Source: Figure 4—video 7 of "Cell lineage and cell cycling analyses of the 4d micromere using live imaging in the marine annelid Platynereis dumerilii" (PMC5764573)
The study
The authors film living embryos of the marine worm Platynereis dumerilii by confocal microscopy and trace by hand the cells descending from one early embryonic cell, 4d, whose two daughters are the left and right mesoblasts (ML and MR).

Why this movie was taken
It is one of a set that highlights one sub-lineage of ML at a time, here 5ml, a daughter cell from the fifth division of the left mesoblast. The embryo (Sample A) was injected in the D quadrant at the four-cell stage with mRNAs for a nuclear label (HistoneH2A-mCherry), a cell cycle reporter (mVenus-Cdt1) and a membrane label (EGFP-caax); fluorescence is shown in grey, and uninjected parts are dark. Coloured spots are manually placed on nuclei: blue, ML lineage; yellow, 5ml lineage; orange, some MR lineage cells; pink, putative primordial germ cells. Single-panel 3D view from the side, posterior to the right, dorsal up. Only about 60-70 µm of depth from the posterior end was imaged. Stacks about every 10 min for about 12 h, from 8 h after fertilization, warmer than 18°C; clock shows elapsed time. Scale bar 20 µm.

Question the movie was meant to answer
What becomes of the 5ml cell, and where are the cells of its lineage relative to the rest of the ML lineage over time?

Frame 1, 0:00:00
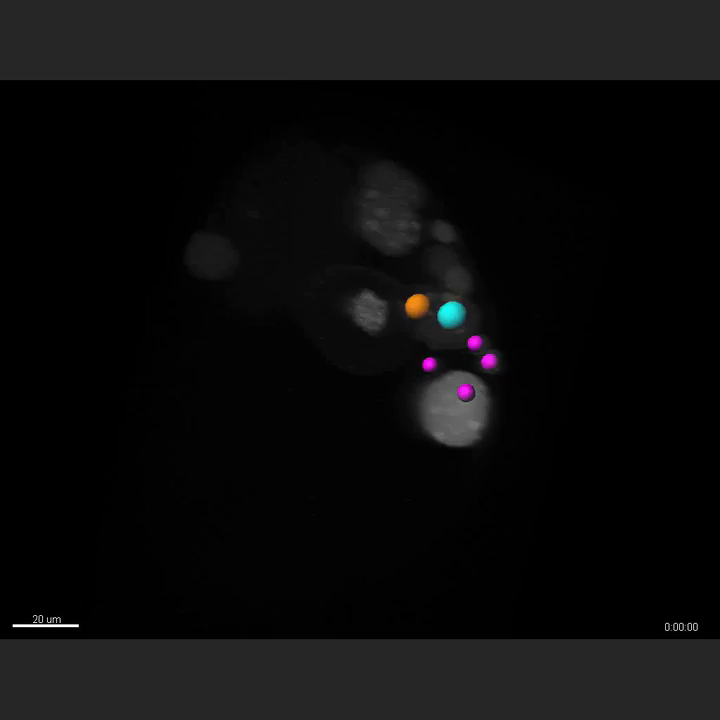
In *Platynereis*, spiral cleavage gives the D-quadrant micromere 4d a founder role. Its daughters, the left and right mesoblasts (ML and MR), act like stem cells, repeatedly budding off smaller daughters while keeping a large mesoblast. From other work, the first two buds on each side are the putative primordial germ cells, and later ones build the bilateral mesodermal bands of the trunk. Histone marks chromatin, EGFP-caax outlines membranes, and mVenus-Cdt1 levels follow the cell cycle, but in grey these signals cannot be cleanly separated. The experiment asks where 5ml, ML's fifth daughter, and its descendants end up among their ML relatives.

At 8 hours after fertilization the lineage is still nearly at its root. One ML mesoblast, faintly outlined by membrane, lies beside one tracked MR cell near the posterior surface. Four putative germ cells cluster just ventral to them, matching two buds per side. No cell carries the 5ml mark, so 5ml has not yet been born. The large, bright, round nucleus beneath the germ cells probably belongs to the yolky macromere 4D; the germ cell mark over it could simply lie at another depth. The large dorsal nuclei are probably ectodermal D-quadrant descendants, perhaps of 2d. Uninjected quadrants are dark but present.

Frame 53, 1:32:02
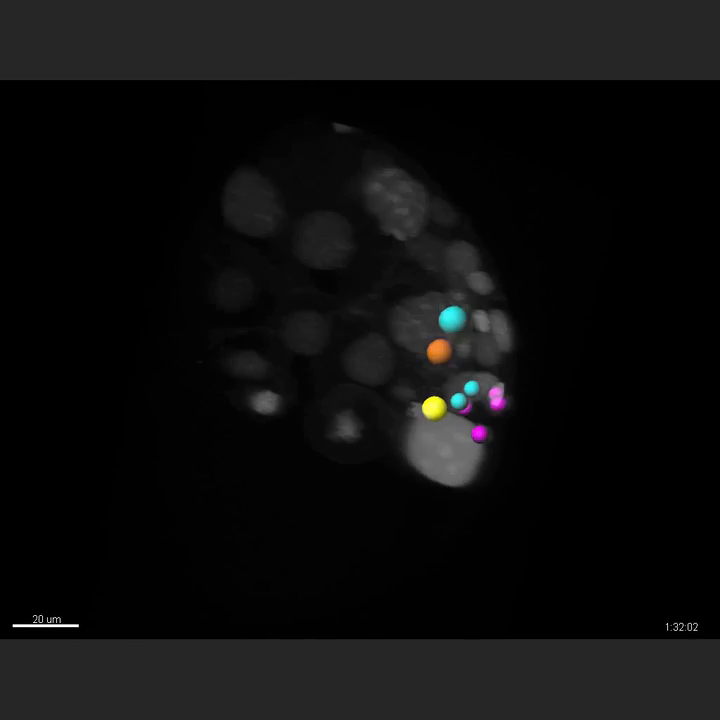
The left mesoblast runs as a fast, asymmetric stem-cell-like lineage and has just produced 5ml. ML buds off one small daughter by about 0:12, a second between 0:27 and 0:45, and 5ml between 0:59 and 1:14, roughly one division every half hour. With two germ cells per side as buds one and two, the small daughters fit 3ml and 4ml. Speed like this probably reflects cleavage cycles with short gap phases.

ML stays dorsal beside MR, while its daughters lie ventrally, probably because the spindle places each bud on that side. 3ml and 4ml sit among the four germ cells, but 5ml lies anterior to them, against the 4D nucleus and about 25 µm from ML. Its larger spot hints at a larger nucleus, perhaps a switch in daughter type.

The germ cells stay at four, and 3ml, 4ml and 4D do not visibly divide, whereas neighbouring cells pass through mitosis with condensed chromosomes and nuclei multiply dorsally.

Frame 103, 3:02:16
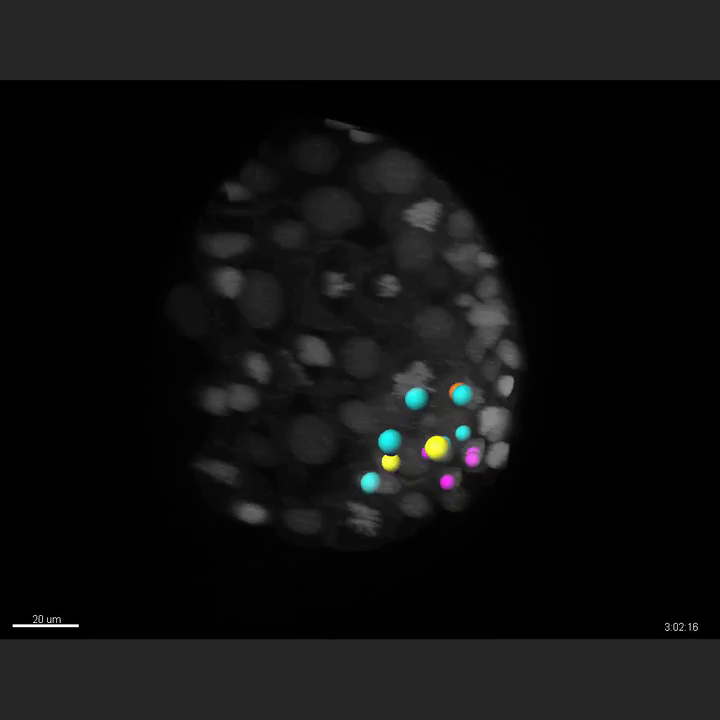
The left mesoblast is now building mesoderm, and its later daughters cycle faster than 5ml. ML buds off 6ml by about 1:48, then divides again by 2:22, leaving two cells flanking MR. The more posterior one is probably the continuing mesoblast. MR's mark doubles by 2:33, so left and right mesoblasts divide nearly together. 6ml divides by 2:40, about 50 minutes after birth, whereas 5ml splits only between 2:51 and 3:02, nearly two hours after birth. This suggests a longer interphase in 5ml.

The 5ml daughters separate along the anterior-posterior axis: one, with the larger spot, stays beside 3ml, 4ml and the germ cells; the other lies anteriorly among 6ml's daughters, in what may be the start of a mesodermal band. The unequal spots may reflect asymmetric division.

3ml, 4ml and the four germ cells remain undivided, but they shift about 17 µm ventrally as the labelled territory spreads over the dark yolky side. This fits epiboly, in which micromeres overgrow the macromeres (PMC3348064), though slight turning of the embryo could add to it. The large ventral nucleus, perhaps 4D, enters mitosis around 2:00 with condensed chromosomes, and smaller nuclei take its place by 2:22, so that cell divides.

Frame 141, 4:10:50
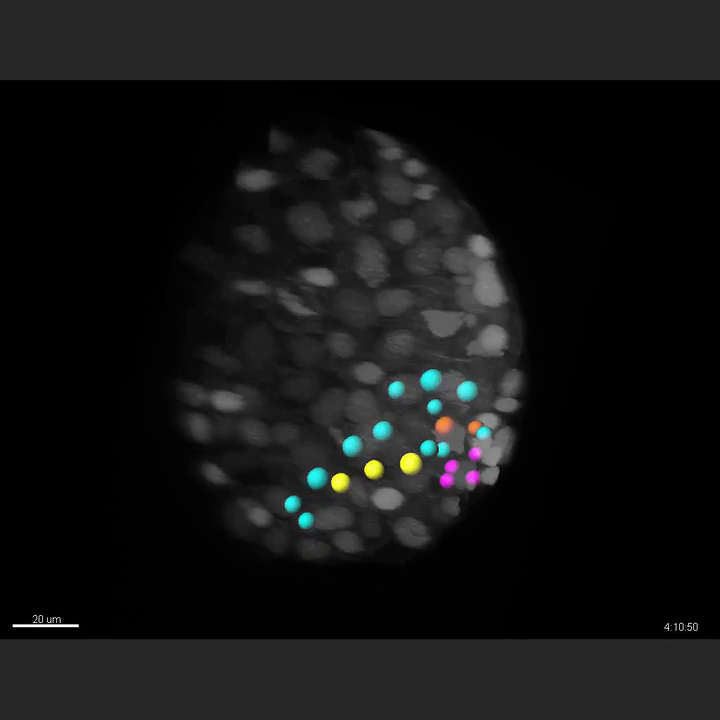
The left mesoblast's progeny are now lengthening into a clear mesodermal band, through division and forward spread. ML-lineage cells apart from 5ml's rise from six to twelve. ML's late derivatives divide by 3:13, while the tracked MR cells stay at two. Another division follows by 3:34, then a burst by 4:00 that includes the band's tip cell, a 6ml daughter. The tip advances about 20 µm anteroventrally while the germ cells barely move, so the band stretches, perhaps by intercalation or active migration.

5ml's larger, posterior daughter divides between 3:45 and 4:00, within an hour of its birth, while its anterior sister stays single. 5ml's long interphase was therefore not inherited by both daughters, consistent with asymmetric division. The three 5ml cells now form a row along the band's ventral edge, between 6ml's progeny and the posterior cluster.

3ml, 4ml and the four germ cells remain undivided, so the cycles of these earlier-born buds are already far longer than those of 6ml or of ML itself.

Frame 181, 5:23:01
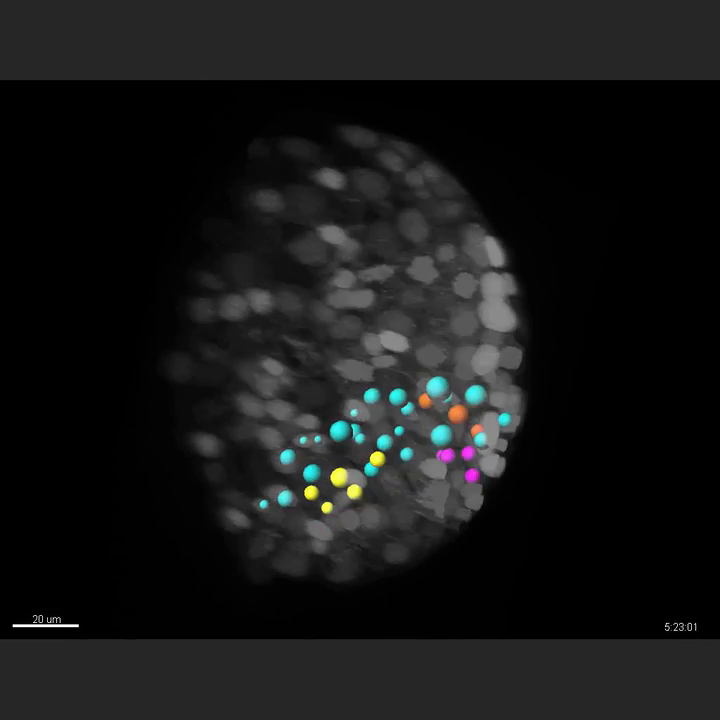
The left mesoblast's progeny are now thickening the mesodermal band more than lengthening it. ML-lineage cells apart from 5ml's nearly double, from 12 to about 23, while the tip advances only about 10 µm. Many of the new nuclei fill the band's middle, probably through division plus local rearrangement.

5ml's anterior daughter divides between 4:21 and 4:32, about 90 minutes after birth, so it was slower than its sister rather than arrested. Two more 5ml-lineage cells divide between 5:01 and 5:12, probably the large posterior one and one anterior one. The row becomes a loose cluster of six, one of them hidden by overlap at 5:23, on the band's ventral side just behind its tip and farther from the germ cells.

3ml and 4ml each divide between 4:10 and 4:21, about 4 hours and 3 hours 40 minutes after birth, so they were slow rather than arrested. The putative germ cells remain four, so their cycles, unlike those of these neighbours, may truly be held. MR-lineage marks rise to three by 4:49.

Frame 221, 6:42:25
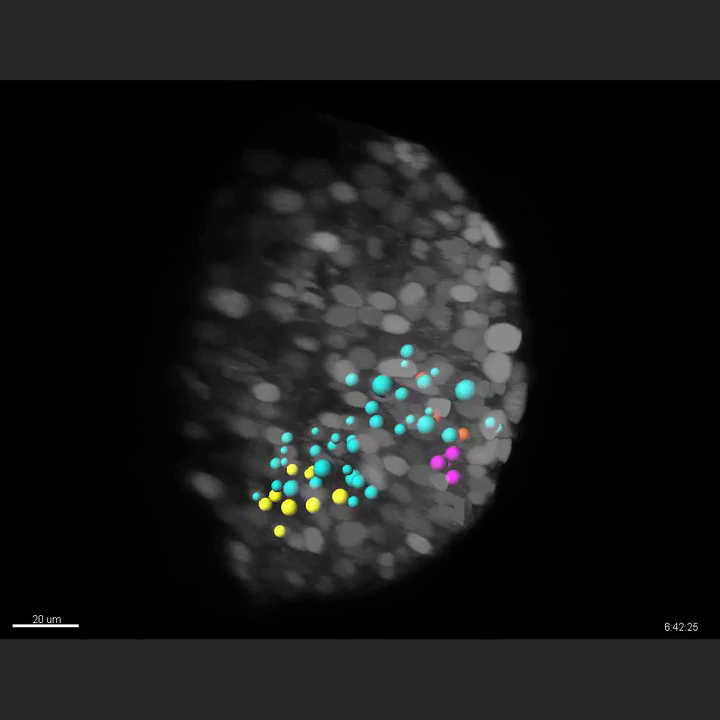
The left mesoblast's progeny are resolving into two populations. An anterior packet contains all the 5ml cells, while a posterior group stays beside the MR cells and germ cells. Companion tracings of this embryo show that the split follows birth order: 3ml, 4ml, 5ml and 6ml descendants all lie in the packet, so the posterior group comes from later divisions of the mesoblast. The few 3ml and 4ml cells have left the germ cells and joined the packet's posterior side. A gap opens between the groups mainly in the last quarter hour, although a slight tilt of the embryo could exaggerate it.

The 5ml lineage grows from six cells to nine through staggered divisions: seven by about 6:20, nine by 6:30. Other ML cells rise from about 23 to the upper thirties, so 5ml's expansion nearly matches its relatives', despite its slow start.

The foremost 5ml cells move about 14 µm anteriorly while the band tip barely advances, bringing them up to the tip along its ventral edge, probably by rearrangement as well as division. The germ cells show no sign of division and shift anteriorly by only about 5 µm, so they lag behind.

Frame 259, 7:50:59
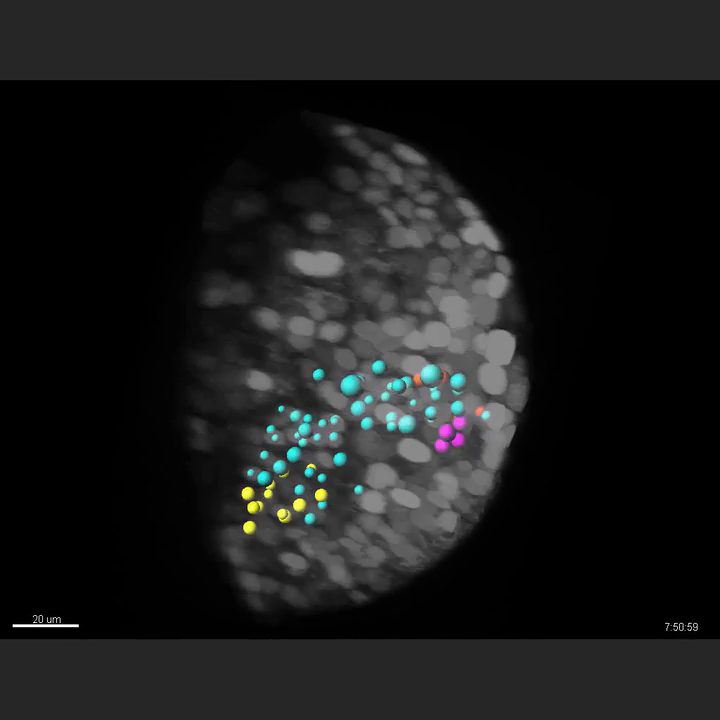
The left mesoblast's progeny are rearranging more than multiplying. The 5ml lineage grows from nine cells to about twelve, while other ML cells rise only from the upper thirties to the mid-40s (overlapping marks make these minimum counts). Most cells therefore have not divided for over an hour, suggesting cycles are lengthening, perhaps ahead of differentiation.

The foremost 5ml cells advance another 5 to 8 µm and now occupy the band's anteroventral tip, with only a few other ML cells nearby. Dorsal to them, small-marked ML cells, 6ml descendants in a companion tracing of this embryo, spread upward, so the anterior packet broadens dorsoventrally, possibly as trunk mesoderm begins spreading along the body wall.

The posterior group flattens into a strip, and the germ cells, still four, shift steadily about 8 µm dorsally until they lie against it. They may be carried by surrounding tissue or moving actively.

The gap seen at 6:42 closed within about ten minutes. A narrower one opens only by 7:50, so the boundary between earlier-born and later-born ML clones is not a lasting physical separation.

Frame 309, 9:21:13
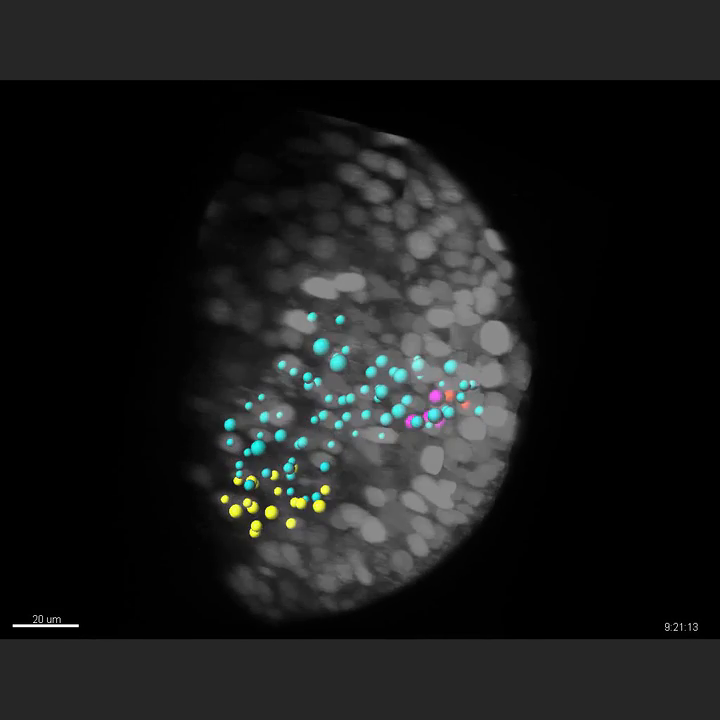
The left mesoblast's progeny now spread into a broad dorsoventral sheet while still dividing. 5ml's descendants rise from about twelve to roughly eighteen, and other ML cells from the mid-40s to about 60-65, so the earlier slowdown was not an exit from the cycle.

A dorsal arm of ML cells climbs 12 to 17 µm, with its leading cells moving fastest in the last 15 minutes. Bright unmarked nuclei dorsal to it shift ventrally meanwhile, so whole-embryo drift cannot explain the climb. These cells probably migrate or intercalate as trunk mesoderm extends along the body wall. The 5ml cells advance 5 to 7 µm yet remain one anteroventral patch, mixing with relatives mainly at its dorsal and posterior edges.

ML cells now bridge the former gap. Companion tracings of this embryo exclude 5ml and 6ml as the source of the arm, so it probably grows from the later-born clones of the posterior group. That group is therefore contributing to the spreading sheet rather than acting only as a posterior reserve. The four putative germ cells, still undivided, move about 6 to 9 µm anterodorsally and loosen among posterior ML cells, at least in this projection.

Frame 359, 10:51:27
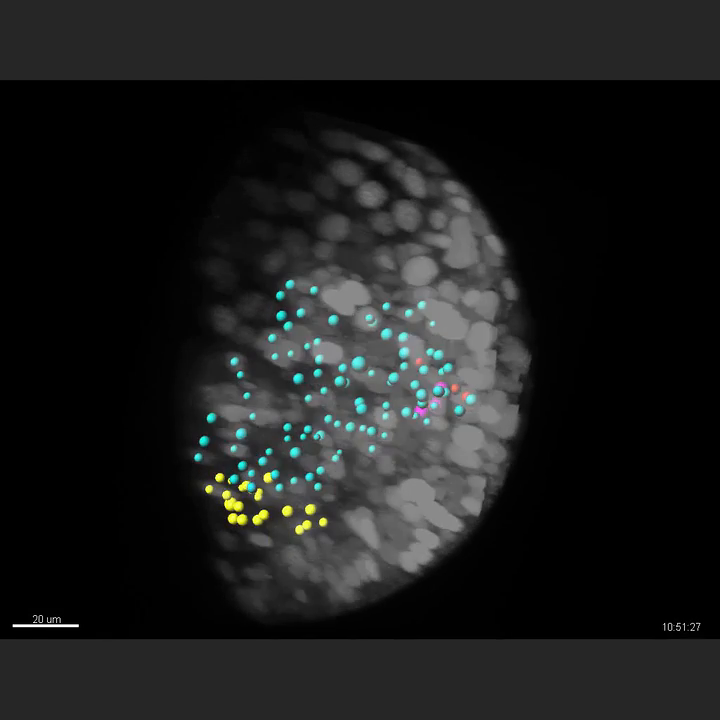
The left mesoblast's progeny keep spreading into a trunk-wide sheet as they divide. ML cells outside 5ml rise from about 65 to roughly 90. The larger marks among them largely give way to small, even ones, as expected if bigger cells are still dividing into smaller ones.

The dorsal arm rises about 10 µm, mostly after 10:18, reaching the level of bright unmarked nuclei that previously lay dorsal to it. The sheet's posterior dorsal edge rises about 15 µm too, so the spread is no longer one narrow arm. Migration or intercalation probably adds to division here.

5ml's lineage slows, from about eighteen to just over twenty cells. It advances about 5 µm, staying ventral with a sharper border against its relatives, perhaps a specific ventral muscle domain. Other ML cells just dorsal now reach slightly farther forward, so 5ml no longer leads the band.

The germ cells show no division and cluster again beside MR cells, so the loosening I described was transient.

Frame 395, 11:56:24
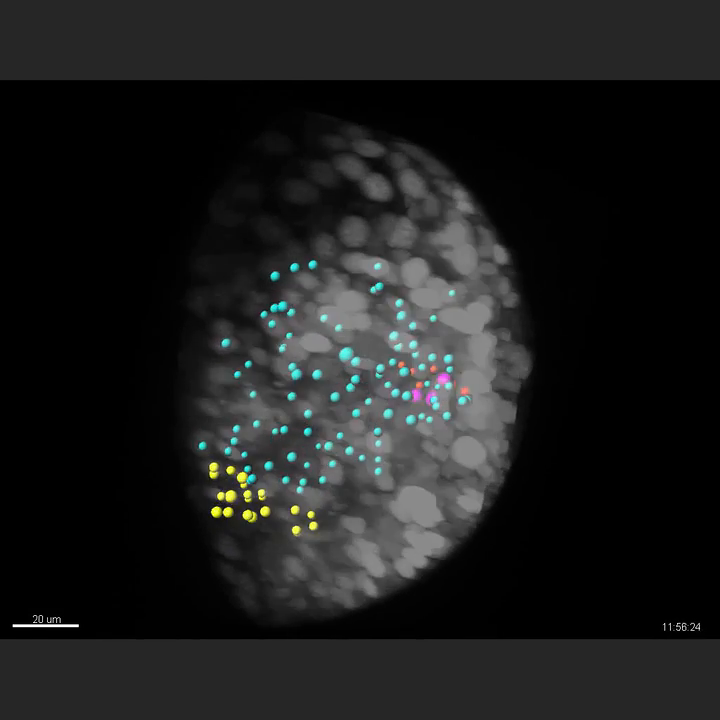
The left mesoblast's progeny end the movie mainly repositioning, with little net growth: other ML cells hold near 90 and 5ml's lineage stays just over twenty. Cycles have probably lengthened again, though as before this may be only a pause. A few tracked MR cells beside the germ cells do divide after about 11:20, going from about four to six.

The sheet keeps climbing dorsally, about 6 µm at the anterior arm and up to 12 µm at the posterior edge. Nearby bright unmarked nuclei hardly move, so these cells probably migrate or intercalate, as trunk mesoderm would to line the body wall.

5ml's descendants stop advancing and stay together anteroventrally, mixing with relatives only at their dorsal border, where the neighbours are mainly 6ml descendants in a companion tracing. A posterior quartet stands slightly apart at the end, perhaps an early subdivision, but this is too recent to trust. The clone's position suggests a regional fate, although no differentiation is visible.

The germ cells stay clustered near MR cells, with overlapping marks but no sign of division.

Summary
The left mesoblast (ML) works as a stem-cell-like founder. It first buds daughters about every half hour, then its progeny build left trunk mesoderm by division and rearrangement. 5ml is born by 1:10, just anterior to the germ cells and earlier buds. It waits nearly two hours before dividing at about 3:02, while 6ml divides within about 50 minutes. Meanwhile the labelled territory and the germ cells shift ventrally, consistent with epiboly. By 4:00 the ML progeny form a band stretching anteroventrally, which thickens until about 5:23. 5ml's descendants move up to the band's anteroventral tip by 6:42–7:50, increasing from six at 5:23 to about twelve. From about 8 h the other ML cells spread dorsally into a sheet, probably by migration or intercalation as well as division. The four putative germ cells show no division and come to lie among posterior ML and MR cells. By 11:56 ML has about 90 other cells and just over twenty in the 5ml clone, with little late growth.

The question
5ml becomes a mostly coherent clone at the anteroventral edge of the ML territory. It starts close to the germ cells (3:02), reaches the anteroventral tip by 6:42–7:50 and forms one ventral patch at 9:21. At 11:56 it is still anteroventral, mixing with relatives only at its dorsal border, while they occupy everything dorsal and posterior. Companion tracings of the same embryo place 6ml directly dorsal to 5ml and later-born clones farther posterior and dorsal, and the posterior view shows 5ml ventrolaterally on the left, well short of the midline. The movie therefore answers position and clone size clearly, but fate only partly. It shows no differentiation and no tissue marker, so muscle or any other identity is a guess. Overlapping marks make counts minimal, and this side view alone cannot show the clone's depth.

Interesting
1. ML's buds differ in cycle length in the order of their birth. The germ cells, the first two buds on each side, do not divide in 12 hours; 3ml takes about 4 hours, 4ml about 3 hours 40 minutes, 5ml about 1 hour 50 minutes and 6ml about 50 minutes. 5ml's daughters also differ: the posterior one, with the larger mark, divides within an hour, the anterior one after about 90 minutes. Increasing bud size or unequal inheritance of cell cycle regulators could explain this. I am fairly sure of the timing, less of the cause. Segmented cell volumes, separate mVenus-Cdt1 traces and the matching right-side cells in several embryos would test it.

2. The putative germ cells show no division for 12 hours, yet shift about 15 µm dorsally between 6:42 and 9:21, while 5ml stays ventral. In other work these cells take up EdU only around 6–8 hours after fertilization (PMC3348064), which fits quiescence. Whole-embryo drift does not explain the shift, but active migration is uncertain because neighbours could carry them. Cdt1 levels with EdU would test arrest; tracking them against immediate neighbours and imaging protrusions would test motility.

3. 5ml's clone stays ventral and compact while other ML cells climb dorsally. This could mean different adhesion or an early regional identity, or simply that position at birth limits mixing. The pattern is clear in this embryo, the cause is not. Ablating 5ml, or photoconverting it and later staining for muscle markers, would help.

